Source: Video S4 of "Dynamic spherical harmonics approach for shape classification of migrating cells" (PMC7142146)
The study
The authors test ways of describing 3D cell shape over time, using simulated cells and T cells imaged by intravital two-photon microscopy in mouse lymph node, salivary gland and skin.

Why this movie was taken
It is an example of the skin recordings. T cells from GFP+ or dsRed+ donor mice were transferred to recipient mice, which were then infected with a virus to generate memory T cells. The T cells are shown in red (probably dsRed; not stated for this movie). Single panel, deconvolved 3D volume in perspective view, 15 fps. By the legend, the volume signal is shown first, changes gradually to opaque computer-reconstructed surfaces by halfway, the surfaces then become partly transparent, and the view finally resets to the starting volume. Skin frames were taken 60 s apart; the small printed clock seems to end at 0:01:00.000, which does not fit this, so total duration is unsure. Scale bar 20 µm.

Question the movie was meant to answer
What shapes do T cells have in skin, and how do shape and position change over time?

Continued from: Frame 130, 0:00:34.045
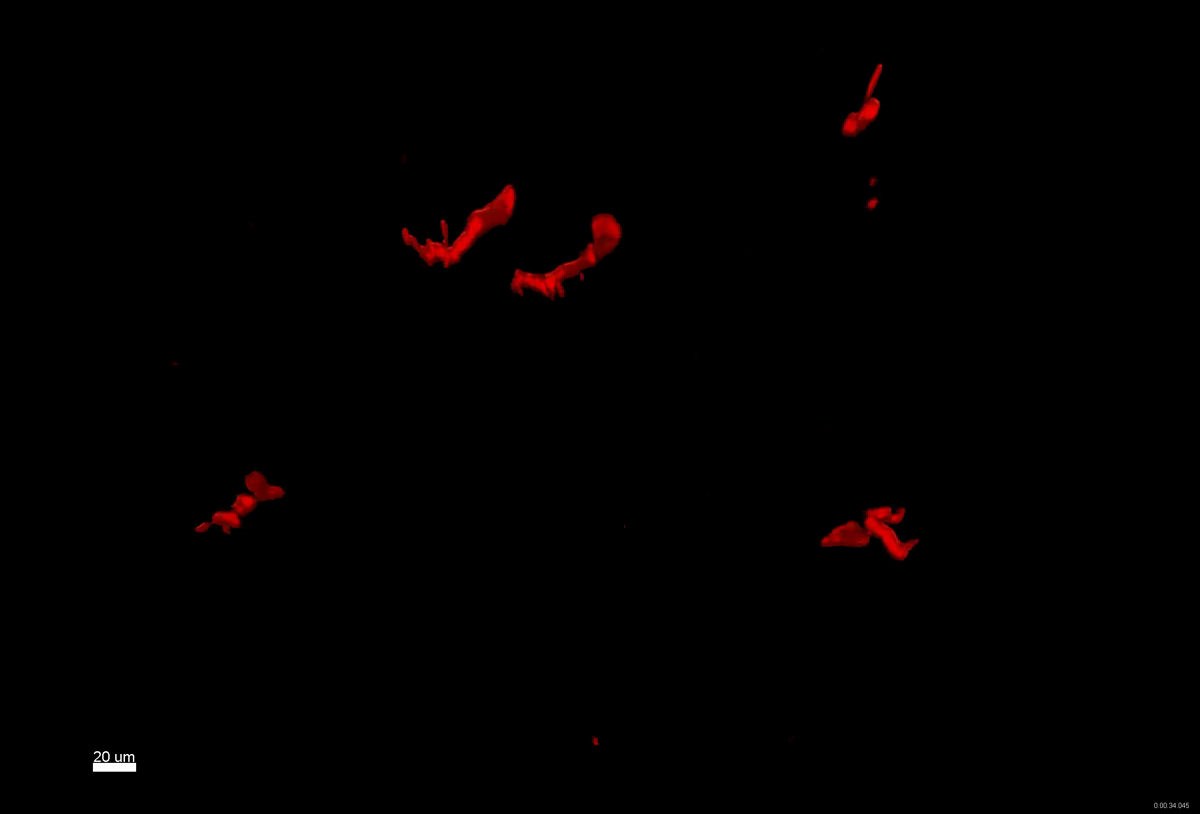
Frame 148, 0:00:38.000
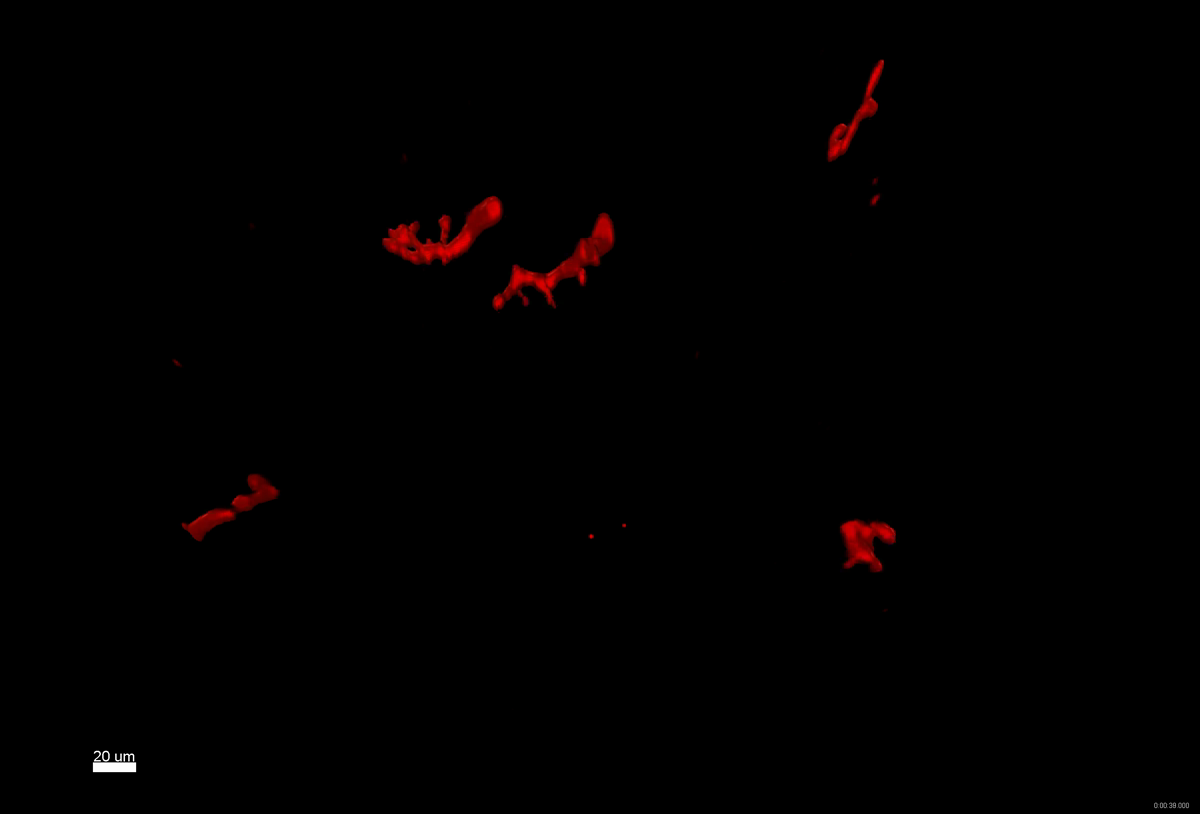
The T cells now turn polarity into travel. The long cell slides as a whole: its rear draws in and its branched front advances, each by about 10 µm, while one upright side finger keeps its position in the tissue as the body moves past. The finger shortens and then regrows at the same spot, so it is probably lodged in a gap, anchored, or probing one opening repeatedly. Its neighbour pushes its front forward by a similar distance and re-forks. Its rounded rear stays put but narrows as the stalk thickens, so cytoplasm may be shifting toward the front.

The lower right cell loses polarity instead. It absorbs its upper knob, sends a new lobe down from the body, then shortens its right arm and pulls in its rear, becoming compact and multi-lobed.

The top-right cell extends its lower end by about 13 µm into a hooked arm, while its thin upper end stays attached, so this piece is one cell. The U-shaped cell smooths its front and advances slightly after a brief, withdrawn extension at the other end.

The spots beneath the top-right cell briefly enlarge, then shrink, so at most the tips of another cell have reached the volume so far.

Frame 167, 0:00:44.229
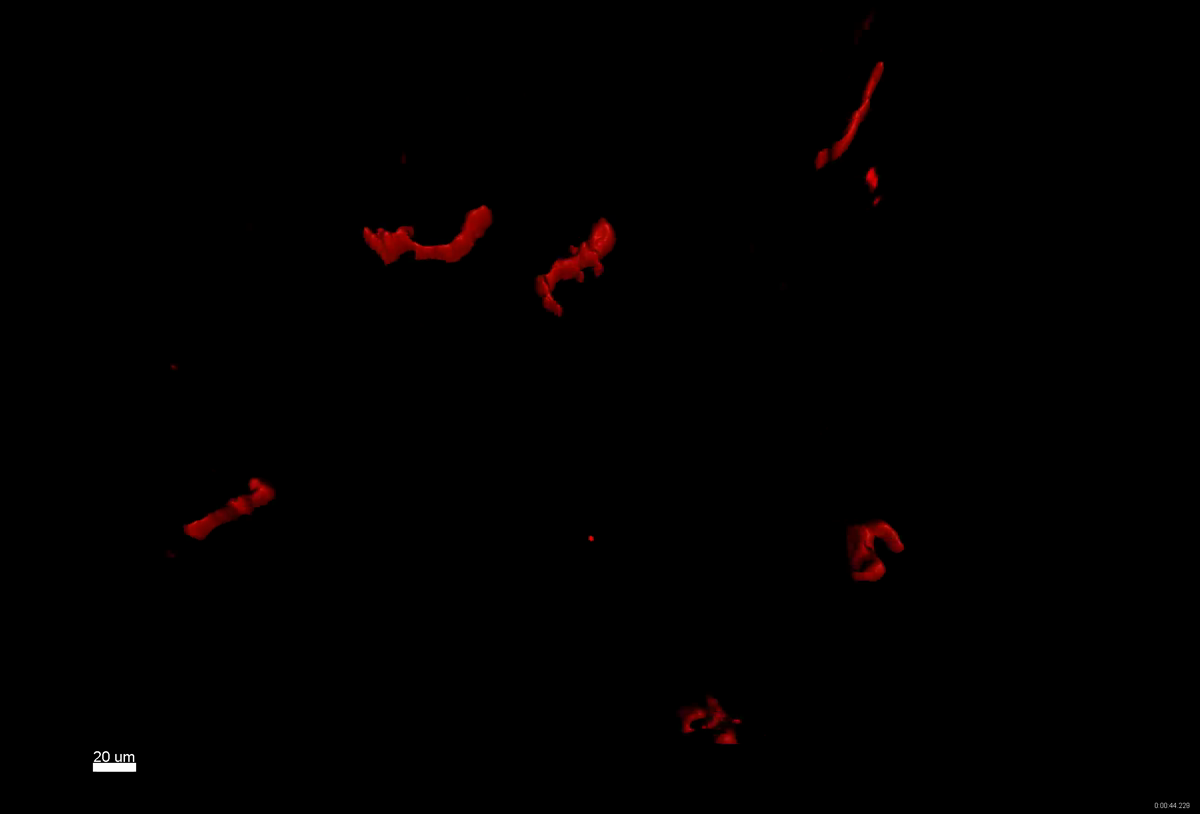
The T cells show that polarity is reversible. The cell beside the long one loses the front it had built: its leading arm pulls back by almost 20 µm toward the rounded rear, while a lower prong persists as the new tip. Its rear never released, so the long stretch did not become travel. Local contraction probably emptied an arm that lost adhesion or met no open path.

The long cell keeps travelling. It absorbs the upright finger, so any anchorage there was temporary, and merges its thin front branches into a broad lobe that advances about 10 µm as the rear follows by about 5 µm.

The lower right cell withdraws its right arm, then regrows it as a hook opposite a thickened lower lobe. The U-shaped cell is now a nearly straight rod, thick segments joined by narrower links, and neither end travels; this beaded form would fit a cell squeezed through successive gaps.

At the bottom, specks enlarge into a lobed, patchy group about 30 µm across, probably one branched T cell entering the imaged volume; its straight lower margin suggests clipping at the boundary.

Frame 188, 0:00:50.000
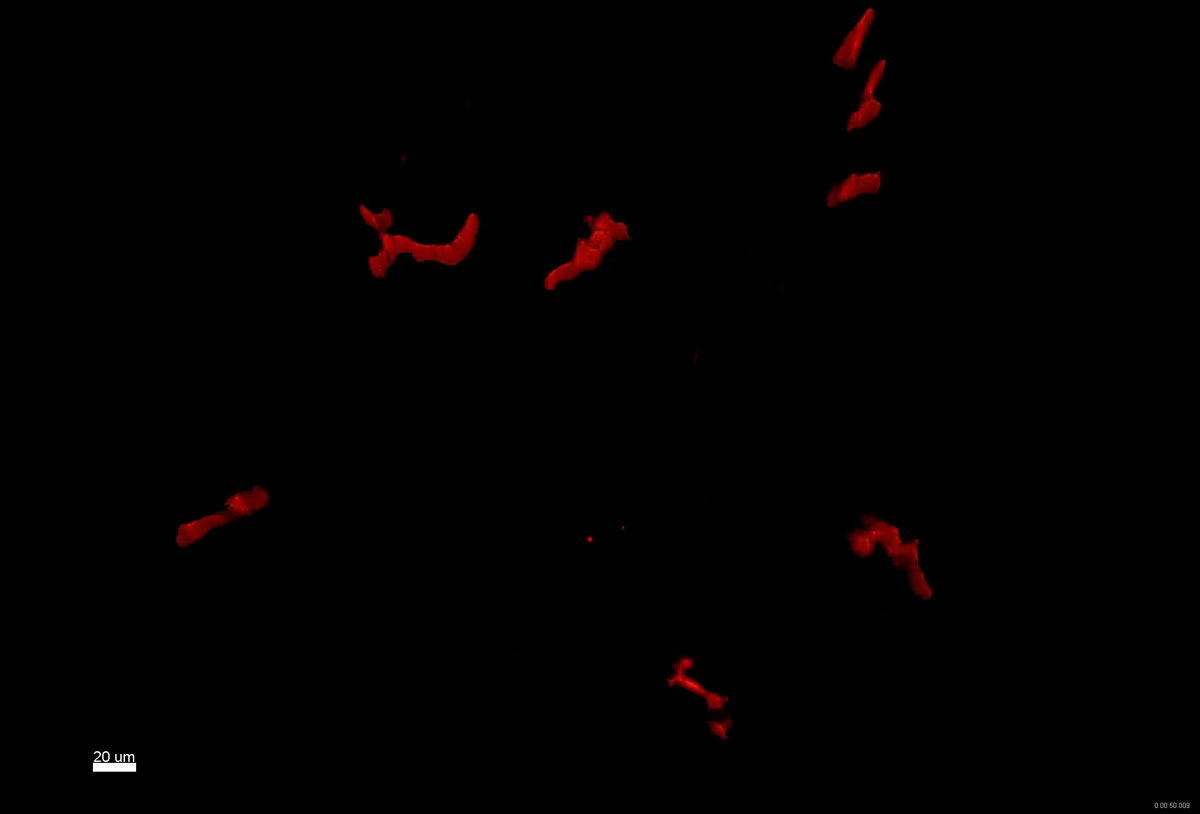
The T cells again trade one arm for another, and the lower right cell shows it most clearly. It absorbs its lower lobe first, then unfolds its hooked arm into a process reaching about 25 µm further, while its rounded body stays put. Probably contraction empties the losing arm as actin growth extends the winner.

The long cell's travel becomes contested: its broad front splits into two diverging branches even as its rear draws in by 5–10 µm. Its neighbour withdraws the lower prong and flank arms, then sprouts lobes from its formerly smooth, rounded rear, perhaps the start of a polarity reversal. The U-shaped cell, now a rod, creeps only slightly.

At the bottom, the patchy group becomes two strands, loses one and extends a forked tip upward by about 20 µm, supporting one entering cell.

The top-right cell retracts its lower arm by over 20 µm. The spots beneath it grow into a 25 µm body, so another cell is entering there. A further elongated piece appears above, probably also entering; neither shows division.

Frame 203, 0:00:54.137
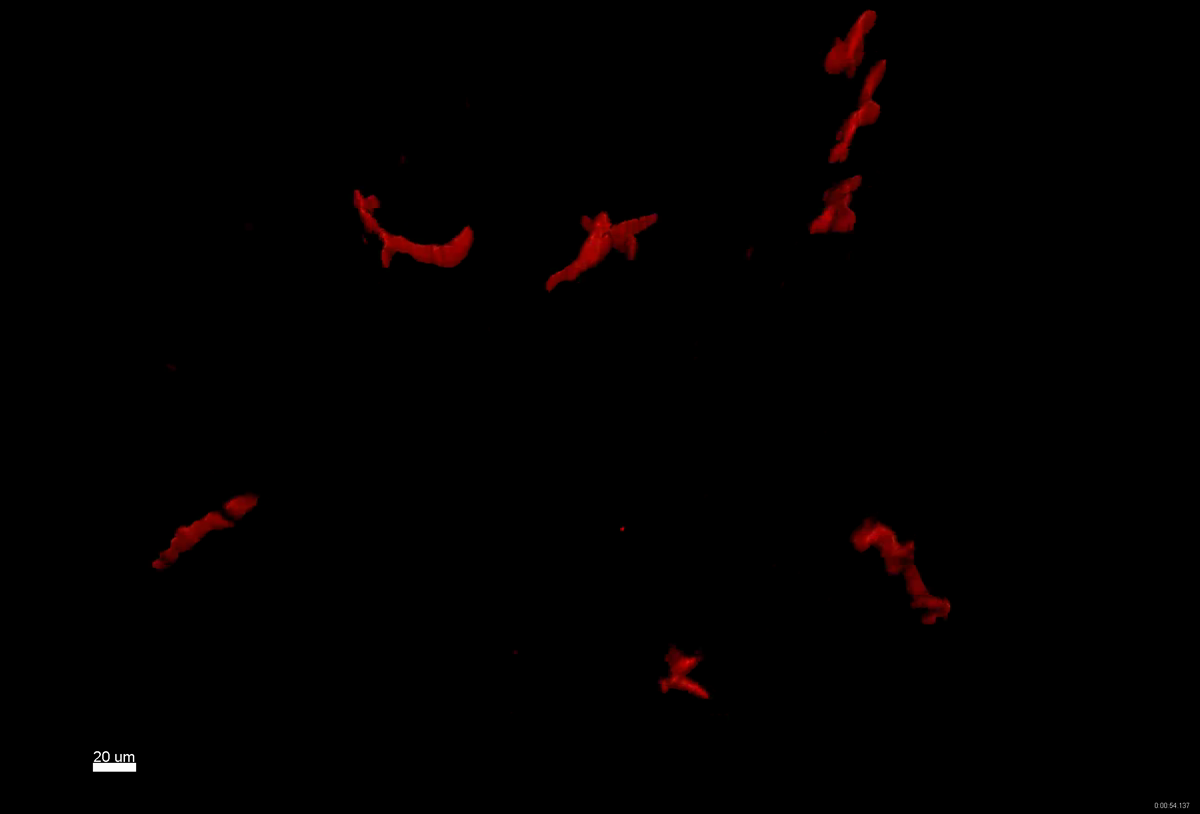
The T cells resolve several contested directions, and a new front can grow while the old one is still in place. The cell beside the long one extends two processes from its formerly rounded rear, one lengthening by about 15 µm, while its former leading tip stays put. That supports a polarity reversal beginning, but until the old tip withdraws the cell is only bipolar, probably with actin growth at both ends.

The long cell settles its fork: the lower branch shrinks to a stub as the upper one lengthens into a thin arm, and its upturned rear draws in slightly. The rod-shaped cell, once U-shaped, now travels, its tip advancing about 15 µm and its rear about 5 µm, so the cell stretches across a narrow neck. The lower right cell advances its arm by at least 10 µm and re-forks, but its outer margin then stops along a fixed line, so part of the front has probably passed out of the imaged volume.

The bottom cell draws in its long lower end by about 20 µm and becomes a compact star.

The top-right cell regrows its lower arm, while the newcomer beneath sends out parallel lobes, then shifts along them, behaving like a crawling cell.

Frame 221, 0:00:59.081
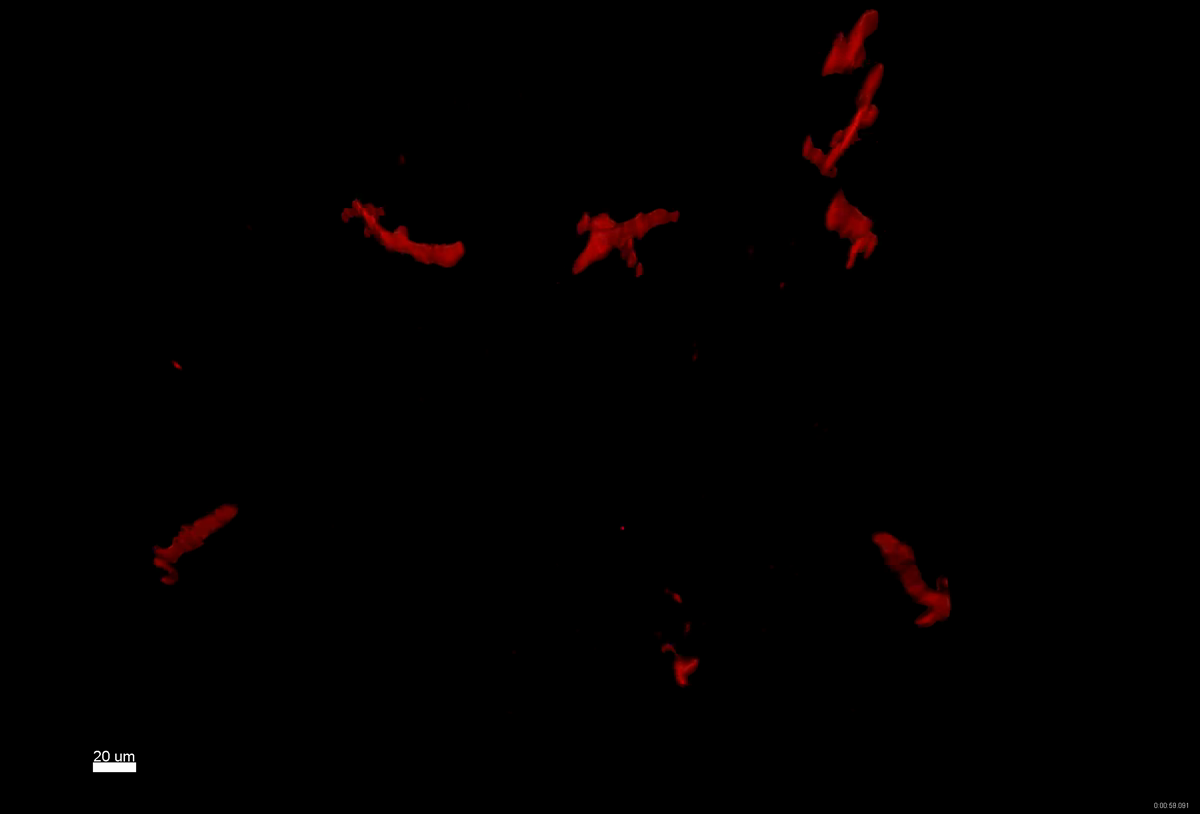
The T cells now withdraw old ends behind new fronts, turning arm choice into polarity. The cell beside the long one extends its newer arms by 5–10 µm first, then abruptly pulls in its former leading tip by about 13 µm, within one recorded image. That strengthens the case for reversal, though the body has hardly moved. Rear contraction probably becomes dominant only once the new front is established.

The rod-shaped cell draws in its rear by about 10 µm, so the trailing segment catches up with the front, which curls a thin hook. The lower right cell likewise absorbs its bent rear. In both, the rendered surface smooths over the narrow middle, so whether cytoplasm really filled it is unclear. The lower right cell's straight outer margin suggests clipping, so front advance is uncertain. The long cell absorbs its side stub and re-branches its front.

The newcomer beneath the top-right cell grows a lower-right lobe before losing its lower-left one, then shifts that way.

The bottom cell shrinks, leaving beaded pieces above it: probably thin arms or partial exit, not evidence of death.

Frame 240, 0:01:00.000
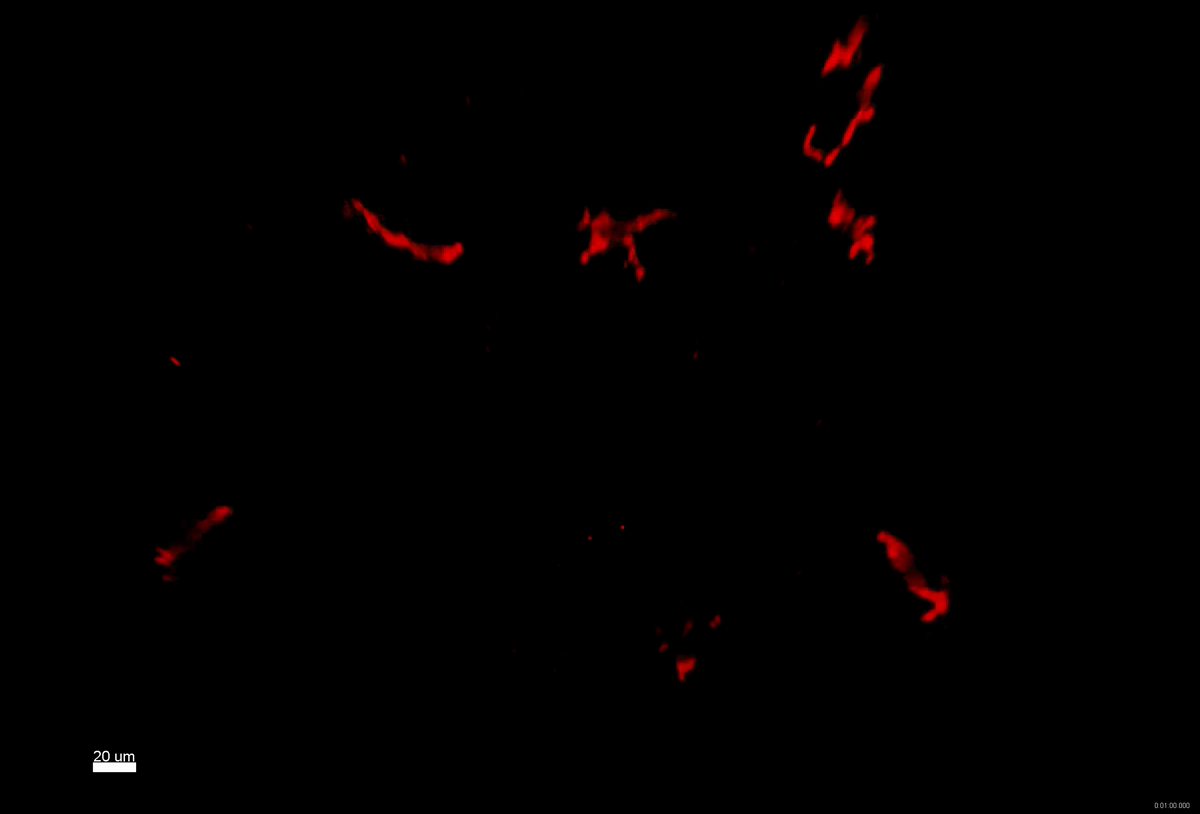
The T cells do little more in this last step, and most of the apparent thinning comes from surfaces fading to fluorescence rather than from contraction. Only one further image of the cells is shown, then held, and its changes are only a few micrometres: the cell beside the long one draws in its old leading end slightly while keeping its newer arms, so its reversal continues without clear travel. The top-right cell opens its lower end into a wider hook, the newcomer beneath it reshapes its lower lobes, and beads around the bottom cell rearrange, fitting fine arms or partial exit.

The fluorescence shows how cytoplasm is distributed. The long cell stays continuous, supporting one cell. The rod-shaped and lower right cells are bright toward their ends but dim between; those middle segments are probably thin, perhaps squeezed in narrow gaps, or lie at another depth. The cells end still elongated or branched, not rounded, consistent with continued probing.

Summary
Transferred T cells in virus-experienced skin search by making and withdrawing branches, and they travel when one branch outlasts its rivals and the rear follows. Actin growth at tips and actomyosin contraction at the rear probably drive this; neither is labelled. The cells begin branched (0:00). By about 0:13 most are exchanging arms around nearly fixed bodies, while the small lower cell crawls and a faster newcomer has already crossed the volume and disappeared. From about 0:30 to 0:34, the long upper cell and its neighbour simplify into front-rear polarity. The long cell then keeps travelling, ending roughly 60 µm from its start. Its neighbour loses its front at 0:44 and, from 0:50 to 0:59, builds new arms from its former rear, ending near where it began. The U-shaped cell becomes a travelling rod. Cells also enter and leave the volume. I saw no convincing division or death. The clock counts recorded images: 61 images fill the 0:01:00, so at the stated 60 s spacing each clock second is about one minute and the movie spans about an hour.

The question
The movie answers this partly. T cells in skin are mainly elongated or branched, often forked or narrow-waisted, and individual cells switch among these shapes. The fluorescence frames at 0:00 and 1:00 show this most directly; 0:13, 0:34 and 0:50 show the transitions, though rendered surfaces may exaggerate thickness and continuity. Position changes less consistently than shape: the long, U-shaped and lower right cells shift by roughly 45–60 µm, whereas the long cell's neighbour shifts by less than 10 µm despite repeated remodelling. While travelling, the long cell and the rod move about 1.5–2 µm per image, so about 1.5–2 µm/min at 60 s, close to the 1–2 µm/min reported for epidermal memory T cells (PMC7917134). These are projected distances in a perspective view, and with few cells and clipping at the volume's edges they do not give shape frequencies or a comparison with other organs.

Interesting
1. The long cell's neighbour swaps front and rear around a nearly stationary body (0:44–0:59), growing new arms before withdrawing the old tip. The rear may become a front before the old front is fully lost. I am fairly confident of the sequence, not of the cause. Imaging F-actin and myosin reporters together, with myosin inhibition, would test it.

2. The long cell slides past an upright finger that keeps its place while it shortens and regrows (about 0:33–0:41), then absorbs it by 0:42. The finger may be a temporary adhesion, be wedged in a gap, or probe one opening repeatedly. Confidence is good for the motion, low for anchorage. In other work, losing the integrin α1β1 (CD49a–CD29), but not CD103, removes the branched shape of epidermal memory T cells, suggesting protrusions that anchor briefly to matrix (PMC7917134). Blocking α1β1 while labelling keratinocytes and collagen would help separate these.

3. One newcomer crosses the volume with a broad, lobed front (about 0:02–0:10), covering roughly 14 µm per image, several times faster than the cells that mostly probe. T cells in the dermis are described as amoeboid and those in the epidermis as dendritic (PMC4099935), so it may be crawling in the dermis, or be in a different state. Confidence is low: it is one cell. Mapping depth against collagen second-harmonic signal, with residency markers, would test both.

